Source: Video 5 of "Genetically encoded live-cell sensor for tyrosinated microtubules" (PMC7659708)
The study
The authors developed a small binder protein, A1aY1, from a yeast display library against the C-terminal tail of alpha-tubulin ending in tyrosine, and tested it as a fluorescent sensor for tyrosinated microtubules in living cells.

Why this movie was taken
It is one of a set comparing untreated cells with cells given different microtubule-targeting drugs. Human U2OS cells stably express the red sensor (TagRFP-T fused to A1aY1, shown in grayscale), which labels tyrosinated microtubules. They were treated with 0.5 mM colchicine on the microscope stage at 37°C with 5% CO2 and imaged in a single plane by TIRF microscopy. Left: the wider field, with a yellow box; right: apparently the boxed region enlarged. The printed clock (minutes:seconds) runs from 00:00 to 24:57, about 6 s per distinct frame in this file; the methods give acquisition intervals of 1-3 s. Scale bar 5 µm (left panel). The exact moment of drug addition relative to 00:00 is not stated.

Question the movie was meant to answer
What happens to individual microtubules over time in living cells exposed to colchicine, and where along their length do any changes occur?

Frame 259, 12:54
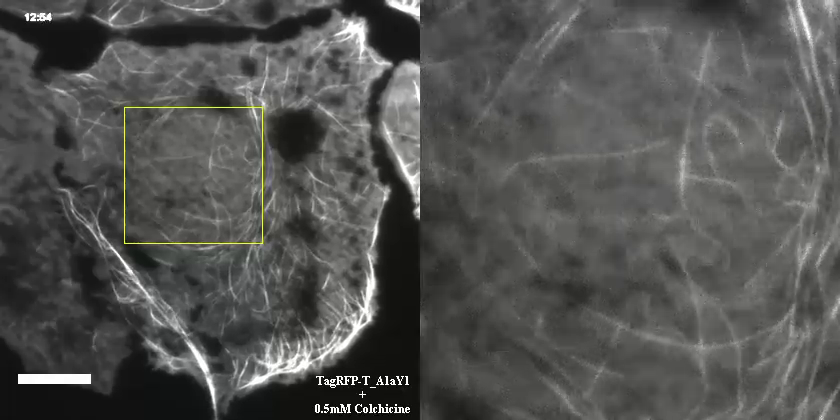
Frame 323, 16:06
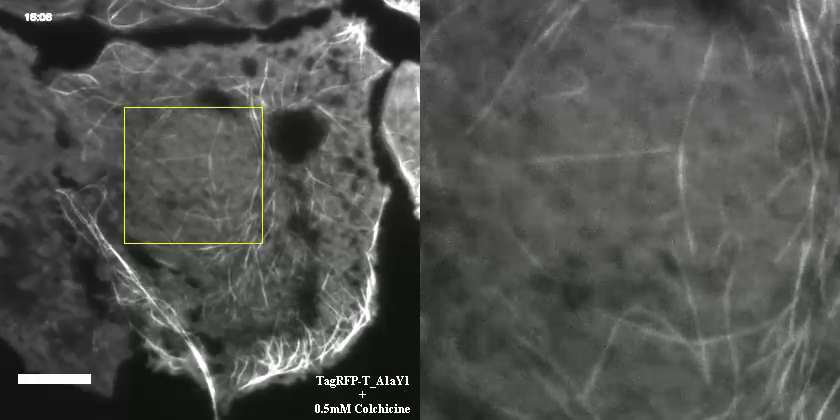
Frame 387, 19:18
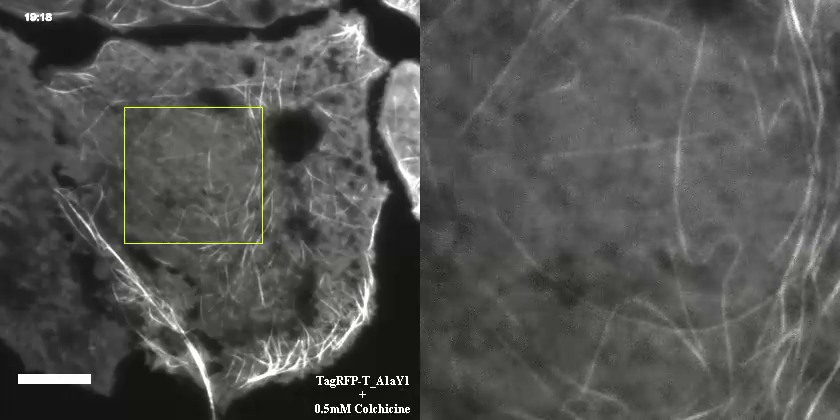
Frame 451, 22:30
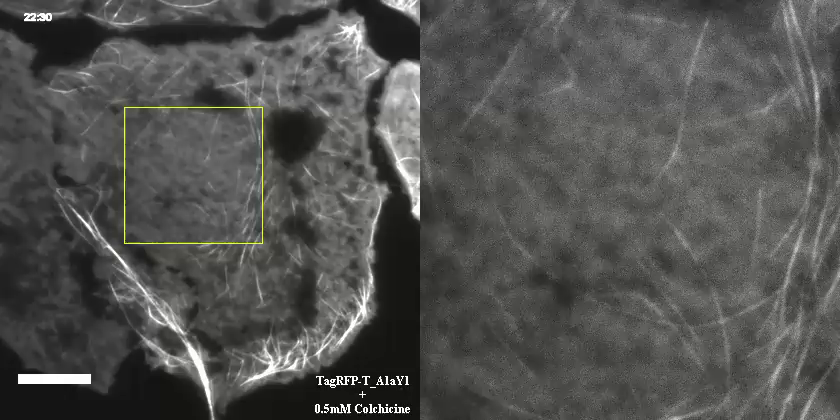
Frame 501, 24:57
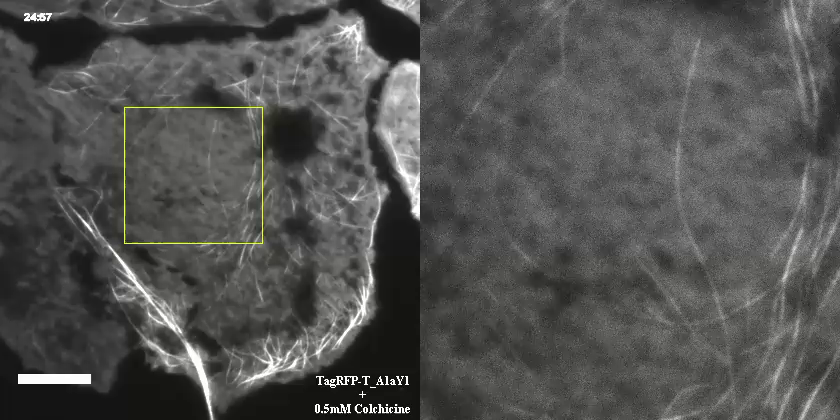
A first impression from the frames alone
A microtubule is reeled into the bundle, apparently along the hooked filament that leaves it. Seen: the trailing end of the horizontal filament creeps toward the vertical microtubule up to about 20:42. It then moves much faster, passing the vertical microtubule by 22:51. At 21:24 its leading part and the hooked filament are separate; by 22:06 they form one straight line into the bundle, and at 24:15 two near-parallel strands can be seen close to the bundle. Inference: the moving filament met the hooked one and slid along it, as expected for motor-driven microtubule-microtubule sliding. The speed-up would follow capture by this track or release from the crossing. It occurs when net growth seems absent, so polymerization is a poor explanation. The notes record the trailing-end advance but not the joining with the hooked filament or the double strand.

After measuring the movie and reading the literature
A loose microtubule joins another near a bundle
In one colchicine-treated human cell, one short loose microtubule appears to advance at both ends until it lies beside a second filament and disappears at a bundle; this may be transport, but the film cannot separate it from end loss plus the filament coming into view.

This rests on one filament in one cell, and the test that would settle it failed: natural brightness texture along the filament could not be followed, because a synthetic 12 px shift was not recovered. No motor was inhibited and no polarity is known.

Late in the colchicine movie few microtubules remain over the nucleus. One lies horizontally, crosses a bright vertical filament, and is last seen at the bundle on the right. What is seen: its trailing end crept about 1.4 µm between 12:00 and 20:00, then about 1.6 µm between 21:12 and 22:12. The leading tip, separate from the hooked filament at 21:24, reaches it at about 22:03-22:12. The hook's own limb is still visible beside the straight strand afterwards, so two filaments overlap; two near-parallel strands show at 24:00-24:12, and both have gone by 24:30. Drift is negligible.

Two parts of the first reading fail. The speed-up begins 50-80 s before contact, so capture by the hook did not start it. And the filament first appears beyond the vertical one at about 17:30, much earlier than stated.

I infer lengthwise transport with some end loss, at about 50%. Both ends finish further right, and visible length was similar at 12:00 and 19:57. Several measurements go against it. Fitted leading position stayed at 730-736 px through frame 442 while the trailing end moved, and the trailing end then stayed at 634-638 px while the leading side extended. The last stretch before the hook brightened almost at once. Visible length fell by about 70 px between 19:57 and 21:36, interior bright spots did not move, and the right part had earlier faded and returned. End loss plus entry into the TIRF layer is therefore a serious rival (about 35%). Compression in frames 426-450 blurs timing further. Sliding by a motor along the hook is untested.

None of three other movies showed a clear counterpart, but they were only inspected sparsely.

Fig. 7C shows this cell only to 16:15 and marks depolymerization and severing; Fig. 7E-F do not measure movement; the passages and review history searched do not mention sliding for this movie. The nearest paper I opened, PMC4790857, shows dynein-dependent lengthwise transport beneath nuclei in LLC-PK1 cells with bleach marks; PMC4739764 covers motor-driven sliding in fly cells. What may be left as new is a single example, under colchicine, of a two-ended microtubule joining another filament at a bundle. Interest is low to modest.

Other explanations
1. Trailing-end depolymerization, with the right part coming into the TIRF layer or swinging in (about 35%). For: shortening from 19:57 to 21:36; static bright spots; near-simultaneous brightening of x 740-758; earlier fading and return. Against: similar visible length from 12:00 to 19:57; the straight strand reaches the hook along its own line. The spot near x 648 partly remains after the filament leaves and may be background.
2. Leading-end growth with trailing loss (about 10%). For: gives two advancing ends; Fig. 7E keeps a small dynamic-instability class in colchicine. Against: net growth is unlikely at 0.5 mM colchicine (established knowledge).
3. Bulk flow, cell movement or codec artefact alone (about 5%). Against: drift 0.5 px or less; the left panel shows the same trailing-end retreat. Compression does affect step timing.

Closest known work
Nearest, passages opened: PMC4790857, where photobleach marks in LLC-PK1 cells show microtubule segments translating along their own contour beneath the nucleus, dynein-dependent. Same: lengthwise transport in an interphase mammalian cell. Differs: marked lattice, no colchicine, no free fragment joining another filament.
PMC4739764, passages opened: kinesin-1 and dynein sliding of microtubules in Drosophila neurons and S2 cells, citing Jolly 2010 and Straube 2006. Same: one microtubule moved against another. Differs: fly cells, marked microtubules, motors perturbed, no colchicine.
PMC6698575, passages opened: free microtubules in 3T3 fibroblasts; no sliding event in the passages returned.
Jolly 2010 was not reached: an id tried from memory was not in the open collection.
Left as new: at most one example, under colchicine, of a two-ended microtubule joining another filament at a bundle. My searches found no paper on this (a check and others), which is limited to titles and abstracts in the open collection.

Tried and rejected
Drift: rejected, 0.5 px or less. First ridge kymograph and automatic end-walk: saturated or caught the hook and background patches, so not used for end positions after contact. Error-function fits of the leading end: stayed at 730-736 through f442, probably held by a bright spot at x 723; reported as contrary evidence, with half-rise times used beside them. Lattice-texture correlation: inconsistent lags and a failed positive control, so discarded in both directions. Hook straightening as the whole explanation: rejected because its short limb remains beside the straight strand at 22:18 and 22:48. Not run: end-fit scatter on a stationary filament, overlap-brightness sum, and tracking of every free filament in this and the other movies.

